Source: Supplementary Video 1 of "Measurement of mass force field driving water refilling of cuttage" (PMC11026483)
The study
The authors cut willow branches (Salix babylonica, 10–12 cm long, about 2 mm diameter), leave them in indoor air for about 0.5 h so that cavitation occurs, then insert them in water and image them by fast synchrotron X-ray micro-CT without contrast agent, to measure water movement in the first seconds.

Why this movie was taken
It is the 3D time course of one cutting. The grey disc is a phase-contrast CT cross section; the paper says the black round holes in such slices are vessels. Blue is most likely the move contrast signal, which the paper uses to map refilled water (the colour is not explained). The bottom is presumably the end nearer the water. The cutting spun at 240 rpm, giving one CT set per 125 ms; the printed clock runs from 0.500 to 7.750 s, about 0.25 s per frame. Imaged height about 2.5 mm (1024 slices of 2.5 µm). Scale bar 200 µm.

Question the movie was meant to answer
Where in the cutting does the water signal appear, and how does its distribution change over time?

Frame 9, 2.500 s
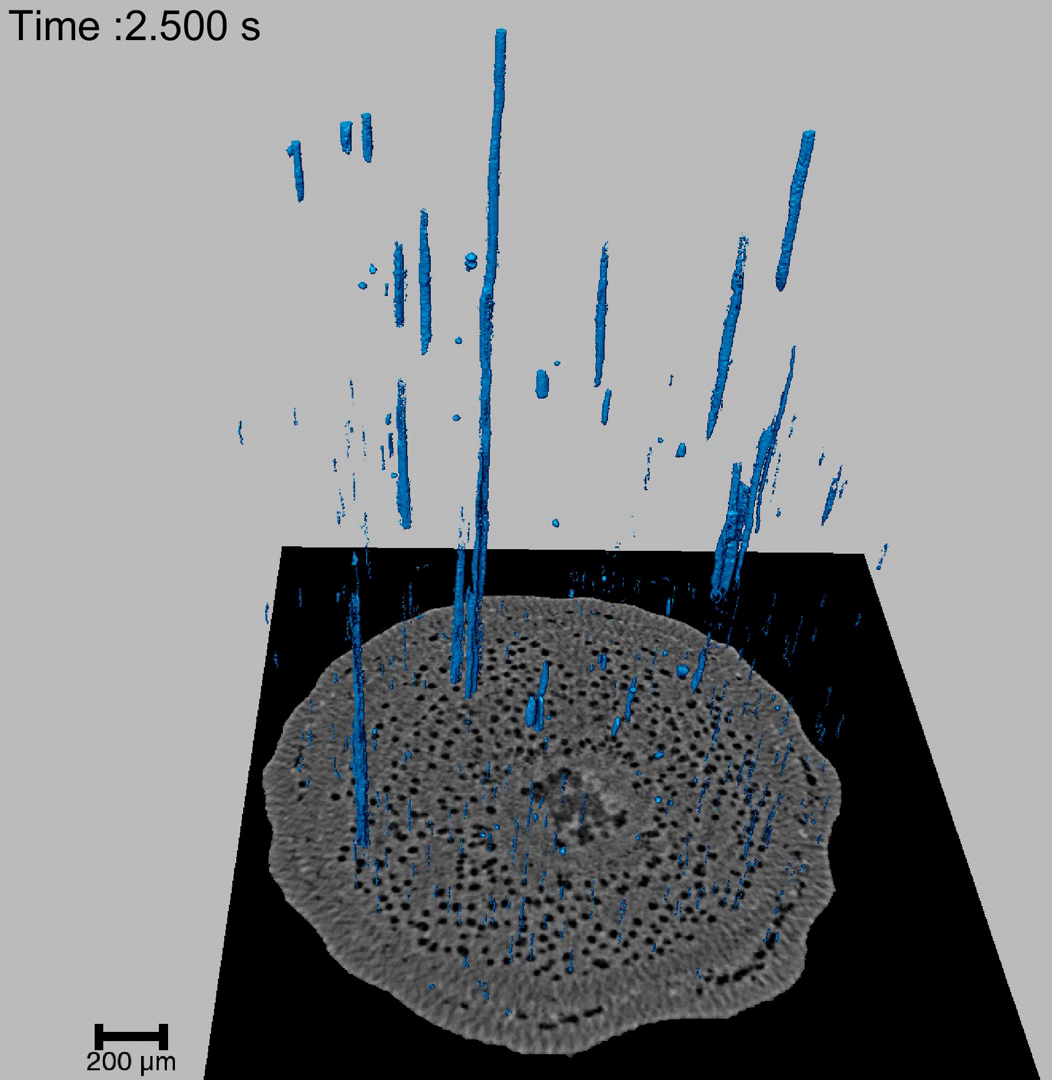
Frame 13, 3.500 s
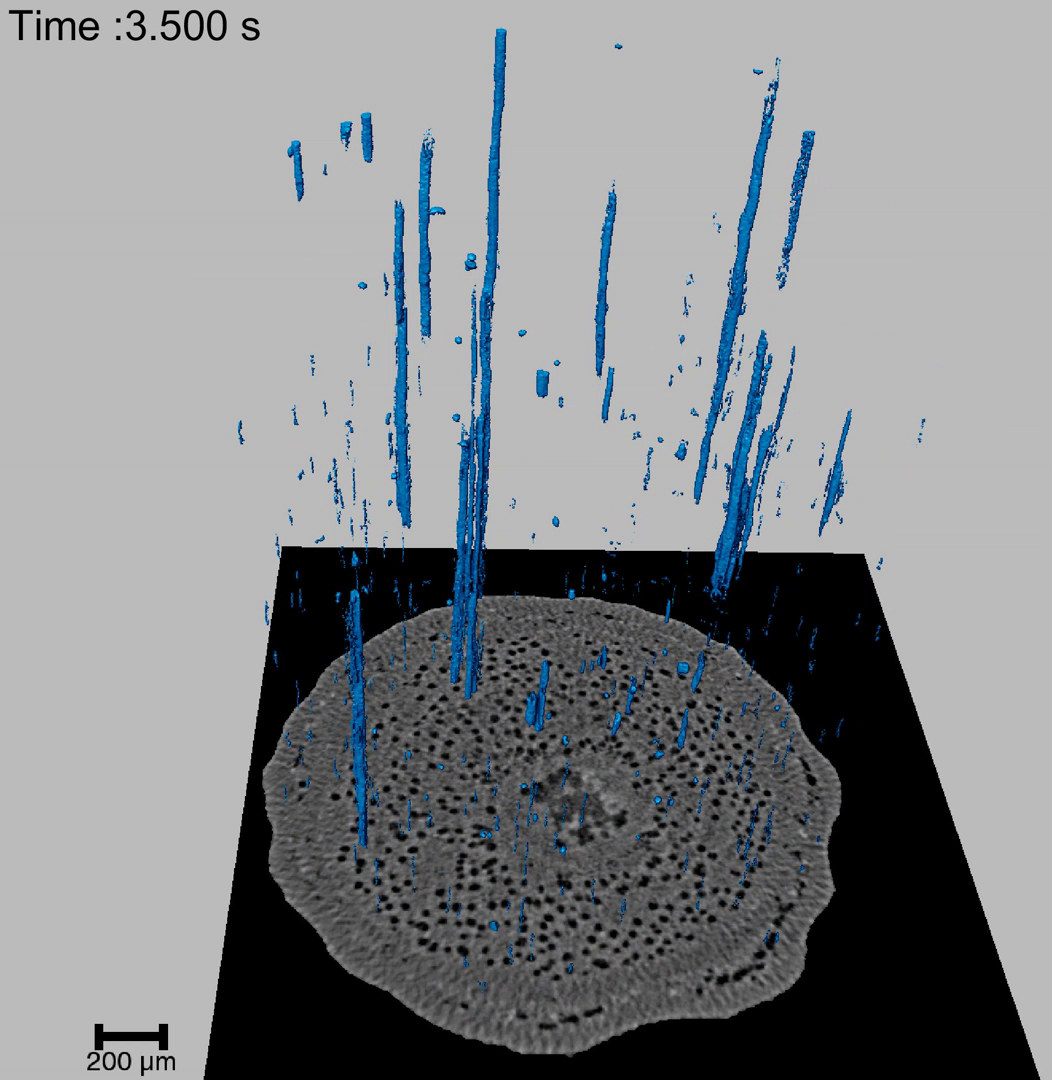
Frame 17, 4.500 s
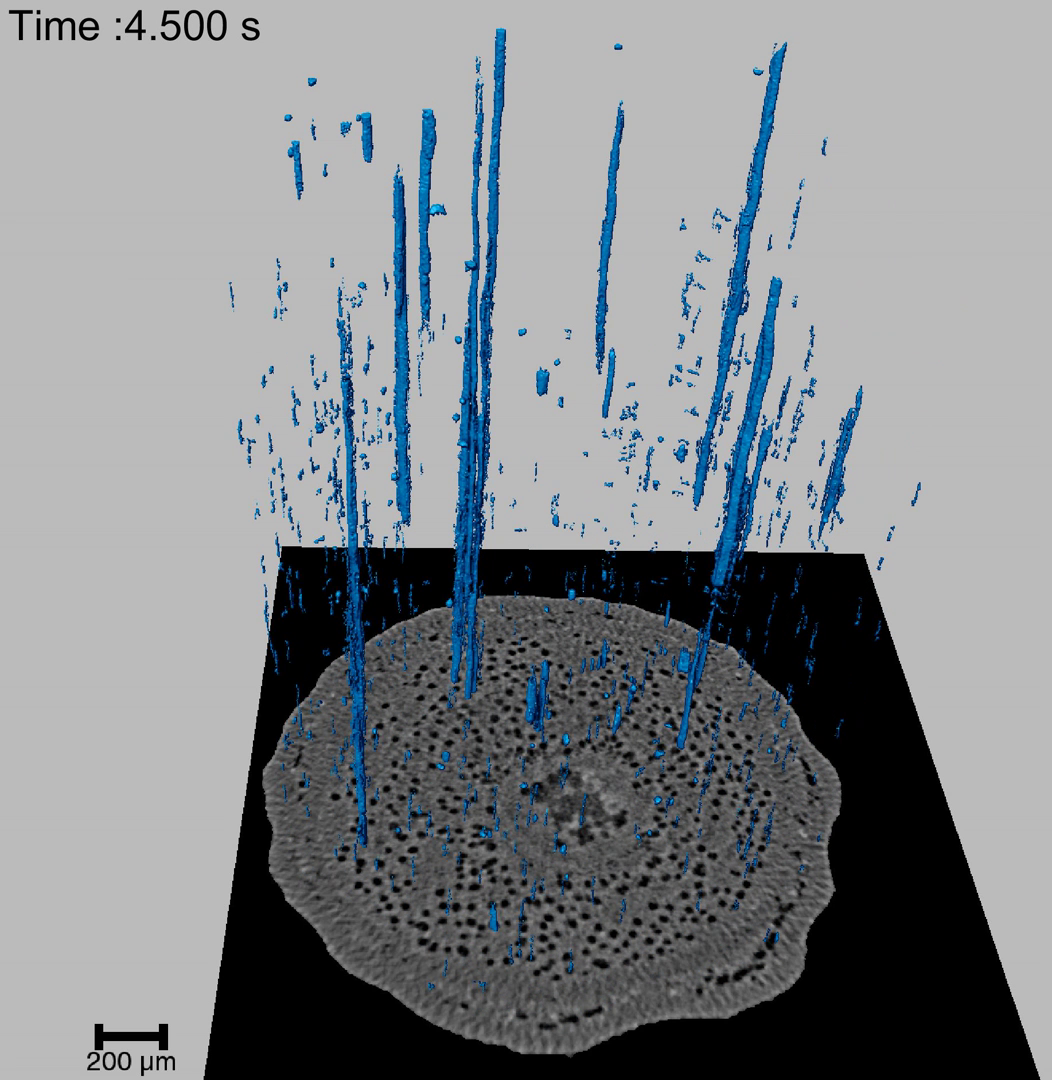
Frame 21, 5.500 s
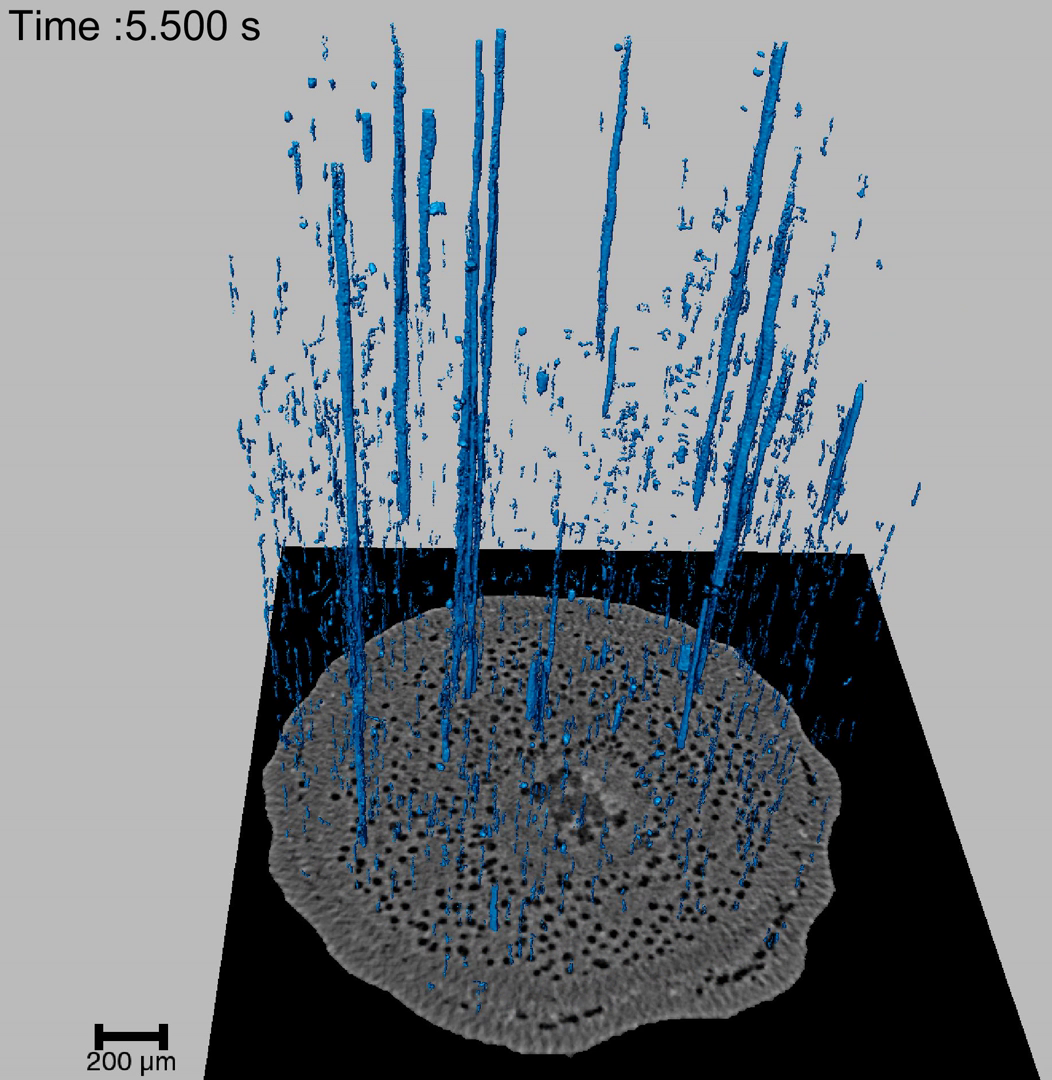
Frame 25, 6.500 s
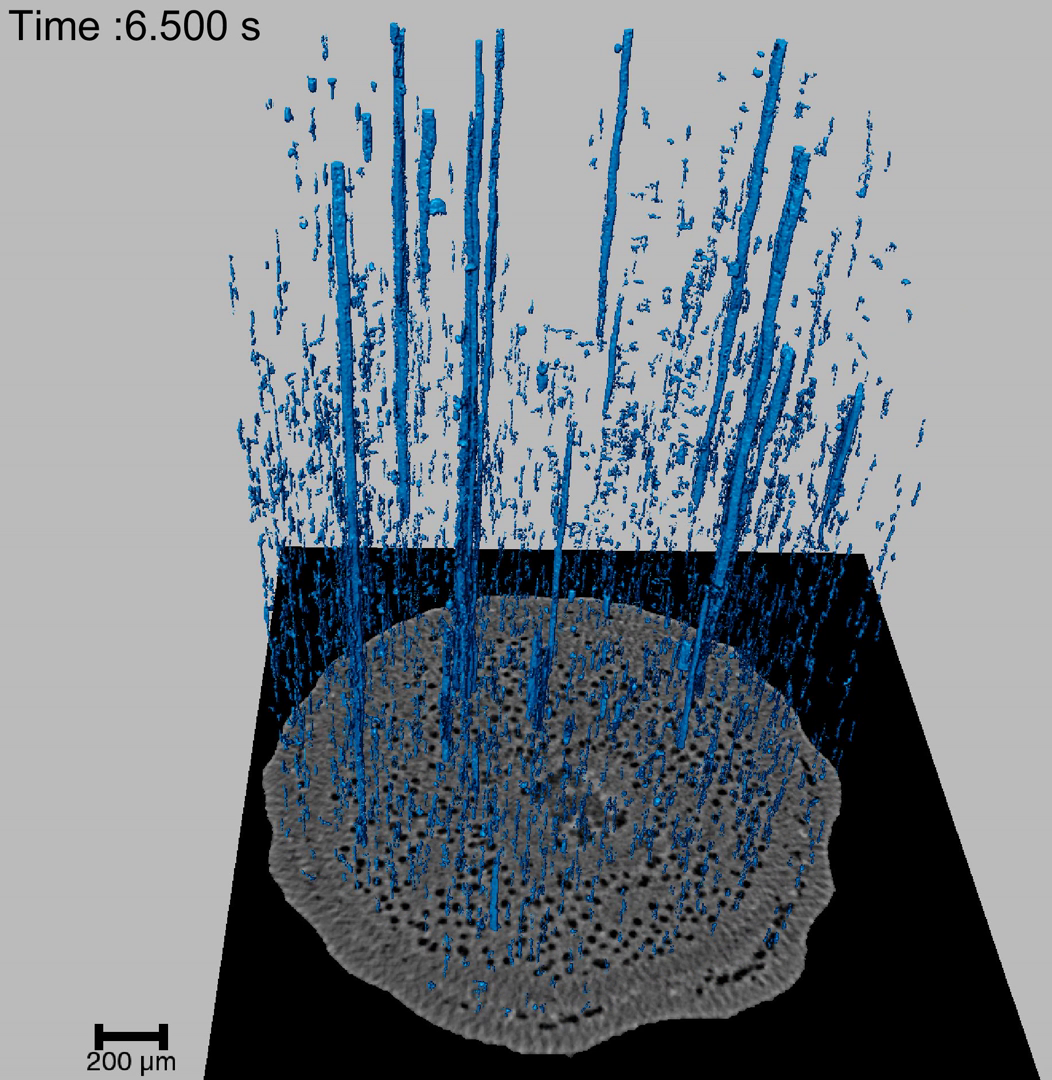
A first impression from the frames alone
A stalled column resumes about a second after a lower strand reaches its base. Frames: the thick column climbs from a fixed lower end with no visible signal connecting it to the water end, and its tip is nearly fixed from about frame 16 to 20. Meanwhile a separate strand below rises and almost touches its base at frame 17. Small fragments sit in the gap at frames 18-19, and a knot or disc-like joint stays there to the end. Broken signal appears above the stalled tip at frames 20-21 and is solid by about frame 23. Inference: joining the supply below may have released the meniscus above, so that separate segments act as one hydraulic line once a gas gap closes. The notes report the gap closing and the restart separately, not as possible cause and effect. Caveat: a single case, and the new stretch may lie in a neighbouring vessel.

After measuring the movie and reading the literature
Stalled water column restarts; joining not shown
In a willow cutting taking up water, one rising column pauses and jumps on just after a strand comes level with its base, but another view shows that strand passing beside it, and three of four such pause-and-restart events in the movie had no strand arriving below.

Two tests that this idea needs could not be run: whether the strand, the column and the new stretch share a lumen or a pit contact, and what stopped the tip. Both need the CT volumes; the movie is a thresholded rendering of one cutting.

A cutting left in air has gas in many vessels, and water climbs them when it is put in water. The first reader saw a thick column stall, a strand rise to its base, and the column move on, and suggested that the join released it.

The stall and restart are real. The tip is blunt and fixed in frames 16-19, the space above is empty, and then about 120 pixels fill in half a second.

The join is not shown. Two strands rise below, the thin one near the base at frame 17 and the solid one at frame 19. The solid one later climbs alongside the column. In Fig. 1d, drawn from another angle, both pass beside a base that ends freely. The joint seen in the movie is largely a line-of-sight overlap.

Nor is a join usually there. A search of 11 traces found four halts of at least half a second followed by a jump, in three columns. Something arrived below the base in one of four, the focal one; the same measurement that rises from 0.00 to 0.84 there stays low or falls at the others. Conversely, two segments that merge at about frame 11 in another column produce no prompt quickening. The first reader's refuting condition is met on this small count.

Several results go against my own reading. Eight of the 11 traces show no halt, so pausing is not general. The count shifts with the threshold: a stricter setting loses the mid column and a looser one loses the focal event. One restart in the left-front column occurs as its tip bridges to a droplet ahead, so mergers may matter, though not from the supply side. The focal and mid columns restart within a frame of each other, which could reflect a shared cause; background speckle grows steadily through that time without a step.

The simplest account is stop-and-go filling past an obstacle, known from maize and from a model channel and cited by the source paper. The obstacle is inference. Hwang and colleagues, the nearest work opened, already report stopped columns resuming in alternation with neighbours, so a trigger across vessels would be of a known kind too. I give that about one in twelve. What is new is one willow instance.

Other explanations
(a) Joining of the lower strand in one lumen released the column: about 5%. For: right order in time. Against: separate in Fig. 1d, strand bypasses the base, 3 of 4 restarts without it.
(b) Triggering across vessels by pit contact or shared pressure: about 15%. For: the solid strand slows at y about 600 in frames 19-21 just as the column restarts; Hwang 2016 saw resumption alternate with neighbours. Against: one coincidence; 3 of 4 restarts lack it. Not testable in a rendering.
(c) Shared cause across the cutting, physical or in the signal processing: about 10%. For: focal and mid columns restart at frames 19-20 while background speckle climbs steadily (2318 pixels at frame 17, 3739 at frame 20). Against: speckle rises smoothly, with no step at frame 20; left-front restarts at frames 8 and 14.
(d) The upper stretch is a neighbouring lumen: about 10%. For: it overlaps in projection a flat-topped segment lit in frames 3-11 and faded by frame 19, offset by a few pixels; the drawn column widens slightly there. Against: it is in line with the tip, and Fig. 1d draws one column changing colour.

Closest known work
PMC4921478 (Hwang 2016, maize leaf; opened as passages), nearest: columns stop at perforation plates, and stopped columns resume in alternation with neighbouring vessels. Same: stop, neighbour event, resumption. Differs: maize leaf, 2D radiographs, pauses of seconds to tens of seconds.
PMC6331423 (Lee 2019; opened as passages): stop-and-acceleration at a mesh in an artificial channel. Same: halt then fast advance. Differs: no plant, no second strand.
PMC11026483 (source; opened): relay and inchworm; cites stop-and-go; no single-column analysis.
Xu et al. (ref. 48 of the source; not opened): relay refilling in willow, known only from the source's text.
Left as new: only an instance, halts of 1-3 s with restarts in three columns of one willow cutting in 3D.

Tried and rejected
Camera fit to turn screen height into micrometres failed (edge error about 21 px; checks also failed), so distances are in pixels and it is undecided whether the flat top at y 148 is a second stop or the edge of the volume. The gap in Fig. 1d was read by eye. My earlier wording that the column's pauses before the strand arrived show independence is weakened: they fail the 0.5 s search.

